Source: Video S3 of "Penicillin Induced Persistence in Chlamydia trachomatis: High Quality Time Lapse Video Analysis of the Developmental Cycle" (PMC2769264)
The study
The authors use time lapse interference contrast microscopy and DNA assays to follow C. trachomatis L2, a bacterium that grows inside a vacuole (the inclusion) in host cells. Its infectious form is the elementary body (EB) and its dividing form the reticulate body (RB). They test the effects of adding and removing penicillin.

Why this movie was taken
It is the penicillin removal experiment. Living infected cells (BGMK monkey kidney cells by the methods; the legend of another video says McCoy, so the line is not certain) had penicillin G (100 units/ml in the methods), which was removed 20 h post infection. Single view, no fluorescent marker; the red tint is not a reporter. Recording starts about 24 h post infection; time labels are hours after removal. Images were taken every 1 min and played at 25 frames/s, but this file has many repeated frames. No scale is given. Circles mark example inclusions with penicillin-induced RBs: A, a single large aberrant RB; B, a cluster of 4.

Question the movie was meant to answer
What happens, if anything, to the inclusions and the bacteria inside them after penicillin is removed, and when?

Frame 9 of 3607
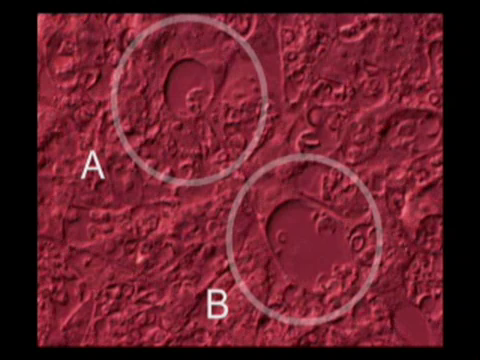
Chlamydia trachomatis is living here inside inclusions, membrane-bound vacuoles in the host cell cytoplasm from which it draws nutrients. Normally an entering EB turns into an RB, RBs divide until they crowd the inclusion, and from about 20 h many turn back into EBs that leave to infect new cells. Penicillin blocks the enzymes that cross-link peptidoglycan, which other work shows chlamydiae need for division. Growth and DNA replication can continue, so an RB swells into an aberrant form instead of splitting. The experiment asks whether these arrested bacteria can divide and make EBs again once the drug is gone, or whether the block is permanent.

About 4 h after removal, both marked inclusions still look arrested. Inclusion A is a smooth, mostly empty vacuole holding one large, rounded body with internal texture, far from the packed mass of small RBs expected of an untreated infection at this age. Inclusion B is roomier, with a few rounded bodies of unequal size along its edge; some at the margin may lie in the host cytoplasm instead. The inclusions have evidently expanded although few bacteria fill them, so vacuole growth probably does not depend on bacterial number. Interference contrast shows shape, not viability, so only later division will show which bacteria are alive.

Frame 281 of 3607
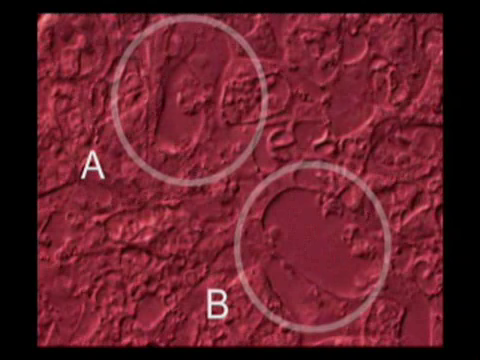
By roughly 8.7 h after removal, extrapolating from the 6 h mark, the inclusions have expanded further, but the bacteria have not clearly resumed dividing. Inclusion A lengthens from a compact oval into a longer vacuole, and B also becomes roomier, mostly in the first couple of hours, yet neither fills with small RBs. This supports the idea that vacuole growth does not depend on bacterial number; in other work inclusions grew as fast under penicillin G as in untreated cells (PMC3871543). The added membrane probably comes from host vesicles and lipids.

The large RB in A persists but looks lumpier, and B's smooth, ring-like bodies have become more lobed or granular clusters along the wall. This may be the first sign of renewed division, though rotation, a focus shift or degeneration could look similar. The lag fits bacteria that must rebuild working cell-wall enzymes, because penicillin bound to its targets does not simply wash away. The bacteria remain mostly near the inclusion margin, probably because RBs attach to its membrane.

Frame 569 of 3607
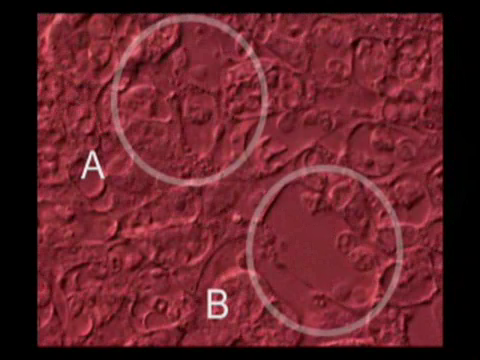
At about 13.5 h after removal, the bacteria are still in the lag phase: neither marked inclusion has filled with small RBs. In A, the large RB is rounded again soon after the last note, then sits near the base of the vacuole and remains one compact body with lumpy contents. Its earlier lobed look was therefore probably rotation or focus rather than division. A's clear space also narrows, so its expansion has not continued, at least in this plane; pressure from neighbouring cells could contribute. A straight dark boundary now runs along one side of A, separating it from an adjoining compartment.

B stays roomy, and the bodies along its wall now look like rounded forms with granular interiors. On the opposite wall, a smooth body gives way to a cluster of small granules, which could be an aberrant RB budding off small progeny or breaking down. Chlamydial DNA replication can continue under penicillin, so a recovering RB could already hold many genomes to share among daughters, but only growing numbers of small bacteria would show that division has resumed.

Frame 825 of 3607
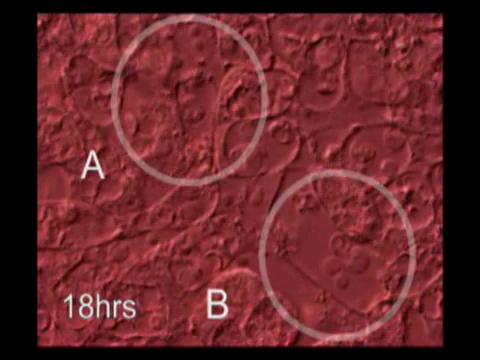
About 18 h after removal, the bacteria still show no burst of division, although neighbouring inclusions keep expanding. In B, four rounded bodies of similar size now form a tight cluster away from the wall. Roughly that number already lay along that side at 12 h, so they probably gathered rather than arose by division. Their contents now look smoother, though focus could contribute.

The granules on B's opposite wall remain a small patch. RBs normally double every few hours, so this weakens my suggestion that they were new progeny; breakdown products or host granules are more likely. Granular host material also bulges into B's outline, reducing its clear space.

A's bacterium looks smaller and more irregular, with fragments nearby. It could be splitting, degenerating or leaving focus. Meanwhile, an unmarked inclusion beside A becomes a roomy vacuole with few bodies, further evidence that the inclusion membrane can expand while bacterial division lags.

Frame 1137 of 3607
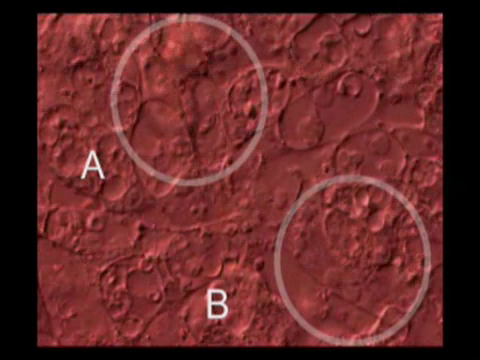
At about 23 h after removal, the marked bacteria still show no clear recovery of division. B's four rounded RBs stay at four, with similar sizes, until about 22 h. RBs growing normally have been measured to double in about 1.8 h (PMC5752669), so at least two doublings could have fitted into the time since they formed a tight cluster. They then fade as the neighbouring granular mass spreads across the inclusion, so I cannot tell whether they persist, lyse or leave focus.

That mass first gains a sharp border, then becomes coarser and full of vesicle-like bodies. I called it host material, but it could be an adjoining inclusion with its own bacteria; a vacuolating, stressed host cell would look similar.

Across the dark boundary beside A, a smooth rounded vacuole bulges out, while A's own space narrows and its bacterium dwindles to a small crescent that is hard to identify. The unmarked inclusion between A and B has shifted away from A and keeps a large ring-like RB in a roomy lumen, so inclusion upkeep still seems uncoupled from bacterial multiplication.

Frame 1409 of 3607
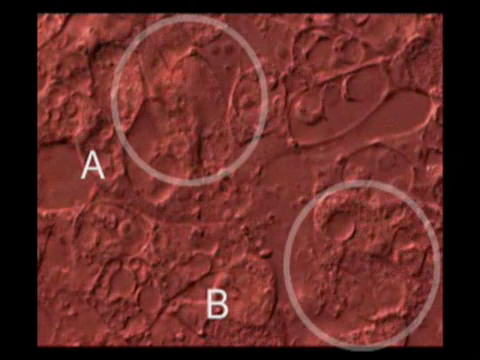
One inclusion at the edge of the field below A is now packed with small granules, the first good sign of renewed multiplication, while most visible RBs still do not multiply at about 27.5 h. By about 26 h its contents are crowded and fairly even, and they rearrange within minutes more than most of the field does, as in the packed inclusion of the study's normal-cycle movie. Only its margin is in view, so I cannot say when it began to fill or whether an aberrant RB seeded it; host cytoplasm remains possible.

The unmarked inclusion between A and B holds two large rounded RBs against its wall, with no small progeny around them. A smooth space beside it becomes sharply bounded, and another widens beyond A as the adjoining granular cell draws back. These are probably gaps between host cells pulling apart, perhaps from infection stress.

Within B's granular mass, a smooth round body or vacuole appears early and persists; the original four RBs remain unidentifiable. In A, a small crescent stays against the dark boundary. Across it, in the adjoining compartment, a few rounded forms persist near the base without clearly increasing.

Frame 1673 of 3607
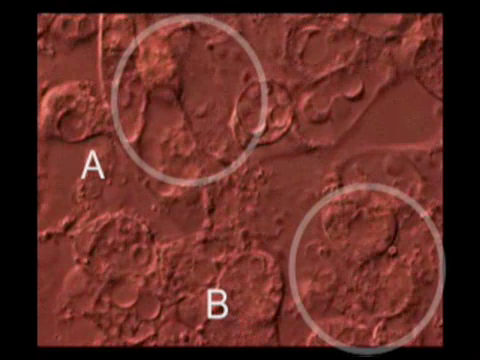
Host cells are now rounding up and losing contact with their neighbours at about 32 h, while the packed inclusion below A remains the only good candidate for renewed bacterial division. Its contents become finer and more even, as expected if RBs shrink while they divide; other work measured a sixfold size reduction as untreated RBs multiply (PMC5752669). Focus could contribute.

The granular cell beside A draws into a compact, sharply bounded body over an hour or two, and a large round structure then becomes visible inside it, either an inclusion or an enlarged RB. Smooth spaces widen as cells retract, supporting my reading of them as gaps. Weakened adhesion or cytoskeletal stress late in infection is a probable cause.

On A's other side, a cell or inclusion rounds up around several large bodies. The two RBs in the unmarked inclusion come to look joined by a curved bridge, but contact or overlap is as likely as division. In A, the small crescent is still alone in a smooth space; the rounded forms across the dark boundary become clearer without multiplying steadily.

B's smooth round structure does not persist: granular material obscures it, and the mass resolves into two rounded lobes. Its contents remain unidentifiable.

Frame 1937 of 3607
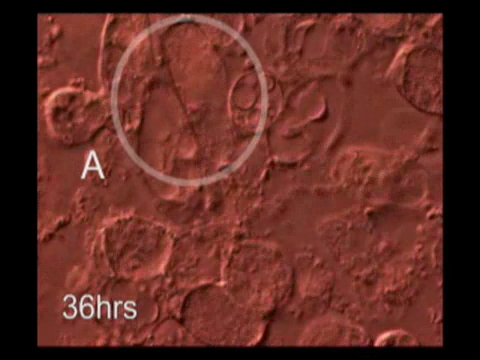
Inclusion B is probably lost at about 34 h, while the packed inclusion below A fills out by 36 h. B's granular mass loses its outline and breaks down within one to two hours, leaving scattered granules and one small rounded body; some may have withdrawn into the elongated cell beside it. That fits death of its host cell, though detachment is possible. No intact vacuole or RB cluster remains recognisable there, so B never visibly recovered.

The packed inclusion now shows a sharp curved border and very fine, even contents. They rearrange between views minutes apart as strongly as those of an untreated packed inclusion, which favours many small, freely moving bacteria. EBs cannot be identified here. A nearby vacuole with large, ring-like RBs becomes more granular but keeps one ring-like body, so focus or breakdown is as likely as division.

The unmarked inclusion rounds up as its host cell edge retracts, yet its two large RB lobes stay joined without small progeny, suggesting a lobed RB or stalled division. On A's side of the dark boundary, fine granules spread through the lower half, either small bacteria or host cytoplasm. The granular cell beside A spreads again, so its rounding was probably reversible.

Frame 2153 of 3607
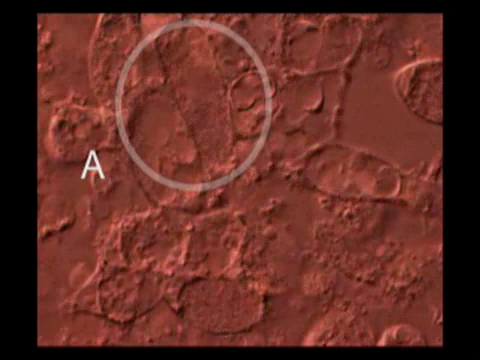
At about 40 h, recovery still looks uneven. Below A, the packed inclusion stays sharply bounded and evenly fine for these four hours, with contents that keep rearranging within minutes. This strengthens the case for many small bacteria from renewed division. A rounded, coarser body beside it fades and the nearby vacuole loses its clear outline, so their state is uncertain.

In A, fine granules now occupy much of the space where its RB was last followed, and they have gone from nearly static to shifting as much as those of the packed inclusion. They could be multiplying bacteria, but moving organelles in a thin host cell would do the same, and no separate inclusion border surrounds them. Across the dark boundary, the adjoining compartment keeps one rounded body near its base in a clearer space. The unmarked inclusion still holds its two large RB lobes without visible progeny; these may be unable to divide again.

Next to the unmarked inclusion, a rounded, coarsely granular host cell loses its outline over a couple of hours, leaving a smooth gap beside an elongated cell with large rounded bodies inside. It may have respread, moved away or broken down; no burst of released bacteria is visible.

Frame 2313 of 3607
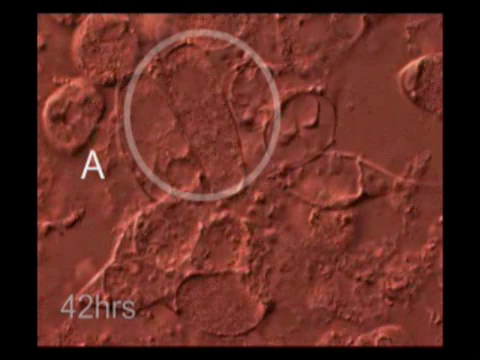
Host cells are still rounding and pulling apart at about 43 h, while the bacteria recover unevenly. Next to A, one cell detaches from A's host and rounds up, and the granular cell above it also becomes compact. The elongated cell shortens, trailing a thin process that is probably a retraction fibre, as expected when contraction outlasts some attachment points.

Below A, the finely grained inclusion stays evenly textured, sharply bounded and full of shifting granules, still the best candidate for renewed multiplication. In contrast, the unmarked inclusion's host edge draws into an oval around the same two large RB lobes, with no small progeny, so stalled division remains likely.

In A, the fine, moving granules now fill most of the long compartment between its straight edges, and a smooth disc shows at one end. A host nucleus in granular cytoplasm fits this well, but small bacteria among the granules cannot be excluded. Across the dark boundary, a second rounded body becomes clear beside the first at the base. Division could produce this, but so could focus, which shifts midway: two rounded bodies elsewhere sharpen and fade within about an hour, one of them beside the finely grained inclusion.

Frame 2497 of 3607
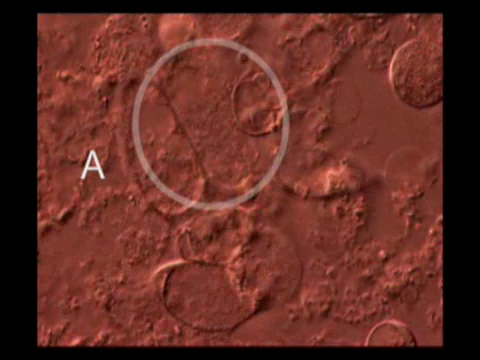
Host cells now appear to be dying, taking some unrecovered bacteria with them, by about 46 h. The unmarked inclusion keeps its two large RB lobes while its outer boundary becomes thin and faint; then, at about 44.5 h, boundary and lobes vanish within some 20 minutes, with no small progeny seen. A faint round outline swells where it was, as a membrane bubble would, so lysis is probable.

Beneath the elongated cell, a separate rounded, granular body loses its outline and breaks down into scattered granules, while the elongated cell itself contracts into a short, thick mass and survives. A rounded cell beside A also disappears, and the cell with the retracting process rounds up before losing its outline. Beside the finely grained inclusion, a thin, smooth membrane bubble slowly expands, as expected when plasma membrane loses its cytoskeletal support and water enters. Earlier rounding may therefore have been the start of death in several cells.

The finely grained inclusion stays intact and still best fits renewed multiplication. The basal bodies in the compartment beside A become indistinct, so the second cannot be counted as a daughter. A's fine granules keep shifting.

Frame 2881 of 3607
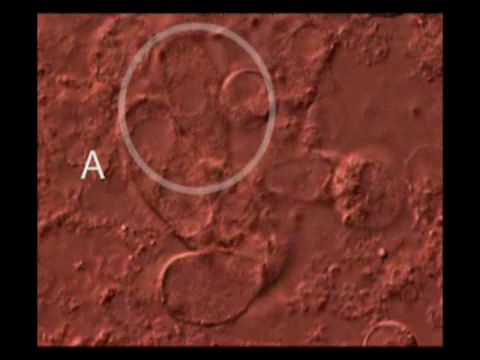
At roughly 52 h, a few hours past the 48 h mark, host cells are still dying one by one, while the finely grained inclusion below A survives. The elongated cell beside A rounds into a smooth-edged oval over several hours, then rapidly changes: its granular contents collapse into a coarse mass, a clear oval space is left on one side and a thin membrane bubble swells on the other. This resembles the earlier bubble, which has shrunk, and fits loss of volume control in a dying cell. A finely granular rounded cell farther away disappears, by lysis or detachment.

The finely grained inclusion stays full and sharply bounded despite the debris, so renewed multiplication remains likely, but EB formation is unproven.

Inside A's circle, beside the compartment where A's RB was last followed, a vacuole rounds up around one or two large bodies, probably unrecovered RBs. The shifting fine granules in A's own compartment gain a clearer straight edge, and the smooth disc among them becomes more distinct; cytoplasm around a nucleus fits this better than before, though multiplying bacteria could still be present.

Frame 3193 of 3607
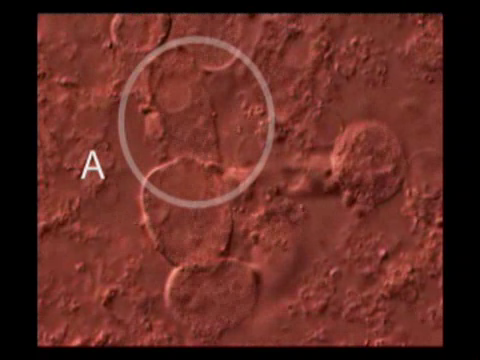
Host cells around A continue to die by about 57 h, a few hours past the 54 h mark, and another inclusion with unrecovered bacteria is lost. In A's circle, the vacuole comes to show several rounded bodies and contracts into a thick, folded form within half an hour. At about 56.5 h it then vanishes within some 15 minutes, leaving a few coarse granules. That fits abrupt lysis better than release of many progeny, though detachment is possible.

The dying cell's coarse mass and bubble give way to one granule-filled sphere, probably as its contents spread through a swollen membrane; its outline later weakens. The oval beside it proves to be a bounded body with a rounded structure inside, not merely space left by collapse, before it becomes indistinct.

The fine granular material in A lies within straight, cell-like edges around one persistent smooth disc, favouring a host nucleus and cytoplasm over multiplying bacteria. Below it, another cell rounds up against the finely grained inclusion, which becomes smaller and slightly lumpier but stays intact, so no bacterial release is evident there.

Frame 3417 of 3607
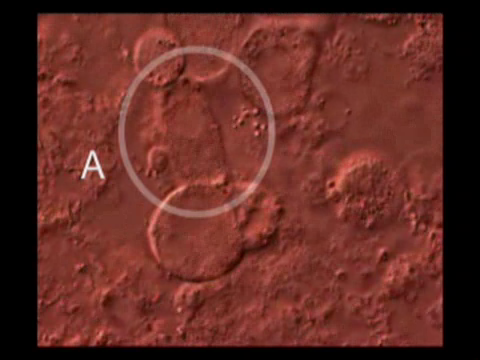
At about 61 h, just past the 60 h mark, the finely grained inclusion is abruptly lost. It stays full and sharply bounded beside the rounded cell below A until about 60.7 h, then disappears within roughly ten minutes, leaving a small lumpy remnant in fine debris. Such speed makes lysis more likely than gradual shrinkage, and other work shows that rupture of a chlamydial inclusion is quickly followed by host cell lysis (PMC5353685). Release of multiplied bacteria is probable, but detachment or death without infectious EBs would look similar.

Fusion with the rounded cell is unlikely because that cell gains no size; it merely rounds where it had been pressed flat. Earlier it extends a bulge that later withdraws, and coarse material gathers into a side lobe next to its smooth, evenly grained bulk. This could be cytoplasm pushed aside by a second full inclusion, or a dying host cell.

The granule-filled sphere becomes coarser but stays rounded. The straight-edged cell in A keeps its smooth disc, and a similar cell becomes distinct nearby, so some host cells probably survive without clear bacterial recovery.

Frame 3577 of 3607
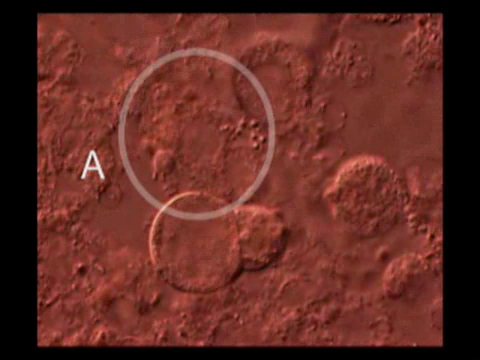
Host cells keep dying at about 64 h, and this closing stretch shows no clear new bacterial growth in the marked inclusions. In A, the rounded granular body beside the straight-edged cell disappears within half an hour. The straight-edged cell then loses its borders over one to two hours, leaving scattered granules and only a faint trace of its disc. I listed it as a probable survivor, but lysis or detachment now seems likelier, though focus contributes. The similar neighbour keeps its disc.

Around the time that cell's remains become sparse, the rounded cell below is released from its attachment and its side lobe rounds up. A distinct boundary now separates the coarse lobe from the large, evenly grained part. That strengthens the idea of cytoplasm pushed aside by a full inclusion, but the fine grain here rearranges less than it did in the lost packed inclusion, and a membrane bubble or two touching cells could look alike. No release is seen.

The granule-filled body persists as a rounded mass.

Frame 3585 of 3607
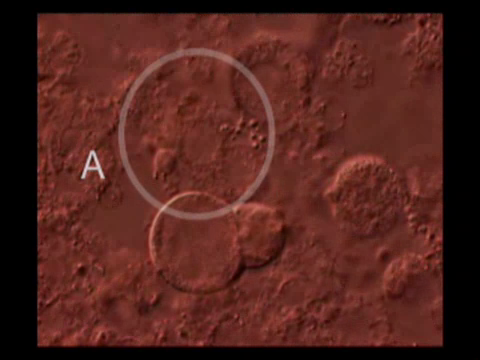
The cells and bacteria do not visibly change over this interval, which covers only about ten minutes at about 64 h. The rounded cell below A keeps its large, evenly grained part and its coarse side lobe, with the boundary between them intact. This partition is therefore stable for now, as a full inclusion pressing cytoplasm aside would be, but stability alone does not rule out a membrane bubble or two touching cells. No bacterial release is seen.

The granule-filled body also stays rounded, and the few coarse granules left in A hold the same arrangement, so they are probably debris stuck to the dish or to cell remnants rather than freely drifting bacteria. A still shows no growing population of small RBs, so the movie is ending without visible recovery there.

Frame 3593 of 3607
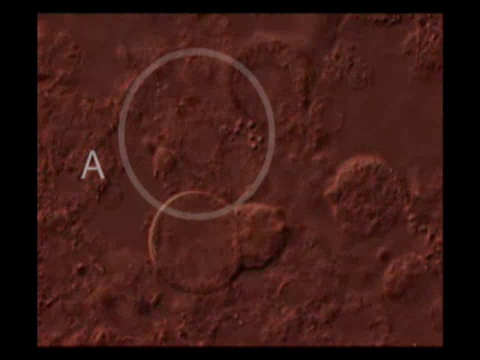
The cells and bacteria do not visibly change in these few minutes, still at about 64 h. The whole picture dims as the movie fades out, so the softer texture of the granule-filled body is not a sign of lysis; it keeps its rounded outline and the small point on its side. The rounded cell below A also keeps its evenly grained part, its side lobe and the boundary between them, with no bacterial release, and the coarse granules in A stay in place.

The lack of clear recovery in A needs careful reading. A had some 40 h of drug-free time before neighbouring cells began to disappear, so loss of the host explains at most its final failure. Fine moving granules did spread through A's compartment from about 36 h, but their straight borders and the disc among them fit host cytoplasm at least as well as small bacteria. Shape alone cannot separate these possibilities, nor show whether the rounded cell's evenly grained part holds EBs; that would need a test of infectivity or DNA content.

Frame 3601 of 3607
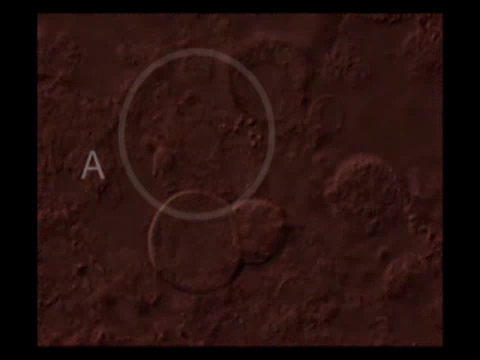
The infected cells show little further change over these last few minutes, still at about 64 h; the picture is fading out, so lost texture does not mean lysis. The side lobe of the rounded cell below A looks slightly rounder, perhaps as its cortex or membrane relaxes, but the shift is too small to call swelling. The boundary with the evenly grained part holds, and no bacterial release is seen. The granule-filled body and A's coarse granules stay in place.

Taken together, the inclusions behaved differently under the same conditions. The finely grained inclusion was already packed by about 26 h, while the unmarked inclusion kept two large RB lobes until it was lost and B showed no recovery before its host broke down. Recovery after penicillin therefore probably differs between inclusions, with some RBs staying arrested until their host is lost. Whether any recovered bacteria became EBs remains unproven.

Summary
C. trachomatis normally divides as RBs inside an expanding inclusion, then makes EBs. Penicillin blocks the peptidoglycan cross-linking that other work ties to chlamydial division, so RBs enlarge instead. At about 4 h after removal, inclusions A and B were roomy and held few, enlarged RBs, and they expanded further without filling. B's four RBs stayed four from about 18 to 22 h, then were hidden by granular material, which broke down at about 34 h with no recovery seen. By about 26 h another inclusion, below A at the field edge, was packed with small granules. They became finer and kept rearranging within minutes, as in the study's untreated inclusion, so they were probably multiplied bacteria. It lasted until about 60.7 h, then vanished within roughly ten minutes, probably by lysis. An unmarked inclusion kept two large RB lobes until it was lost within about 20 minutes at 44.5 h, without visible progeny. Fine moving granules spread through A's compartment from about 36 h, but they could be host cytoplasm. Host cells rounded from about 30 h, and many later died or detached by 64 h.

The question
The movie answers partly. Removing penicillin did not produce prompt, uniform recovery: A and B showed no clear multiplication in the first day (frames 9–1137), B was probably lost at about 34 h (between 1673 and 1937), and A's later contents are ambiguous. Renewed multiplication is probable in the finely grained inclusion, seen at the field edge by about 26 h (before 1409), clear by 36 h (1937) and lost just before 61 h (before 3417). Frame 2313 best shows the contrast, with that inclusion near one still holding large RB lobes. I did not follow one aberrant RB dividing into small progeny, so the recovered bacteria could descend from RBs the drug never fully arrested. EB formation and infectivity are not shown. Published work differs: one paper, citing earlier time-lapse work, describes asynchronous budding of RBs from aberrant forms over 10–20 h, productive in only some inclusions (PMC3866801), while another found no return of infectivity unless cycloheximide was present (PMC3871543).

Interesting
Inclusions expanded early while holding few RBs, as others found under penicillin (PMC3871543). Host lipid delivery may depend on bacterial activity or size rather than number. I am fairly sure of the expansion, less of its cause; measuring inclusion volume in 3D with labelled inclusion membrane and lipid tracers, with transport blocked, would test it.

The two RB lobes in the unmarked inclusion looked joined from about 31 to 44.5 h. Division may have started and stalled, but two touching RBs remain possible. I am moderately sure the pairing was stable and unsure of its cause; membrane, DNA and peptidoglycan labelling would show whether the lobes share a cytoplasm or have a septum.

The granules that filled A's compartment moved as much as those in the packed inclusion. A recovered inclusion or a thin host cell with moving organelles would both do this. I am fairly sure of the motion and unsure of its source; labelled bacteria and host nuclei would decide.

Host cells died even where few RBs were visible. Arrested bacteria might injure hosts, but long illumination or culture stress could too. Uninfected, drug-treated and unilluminated controls with viability dyes would separate these.

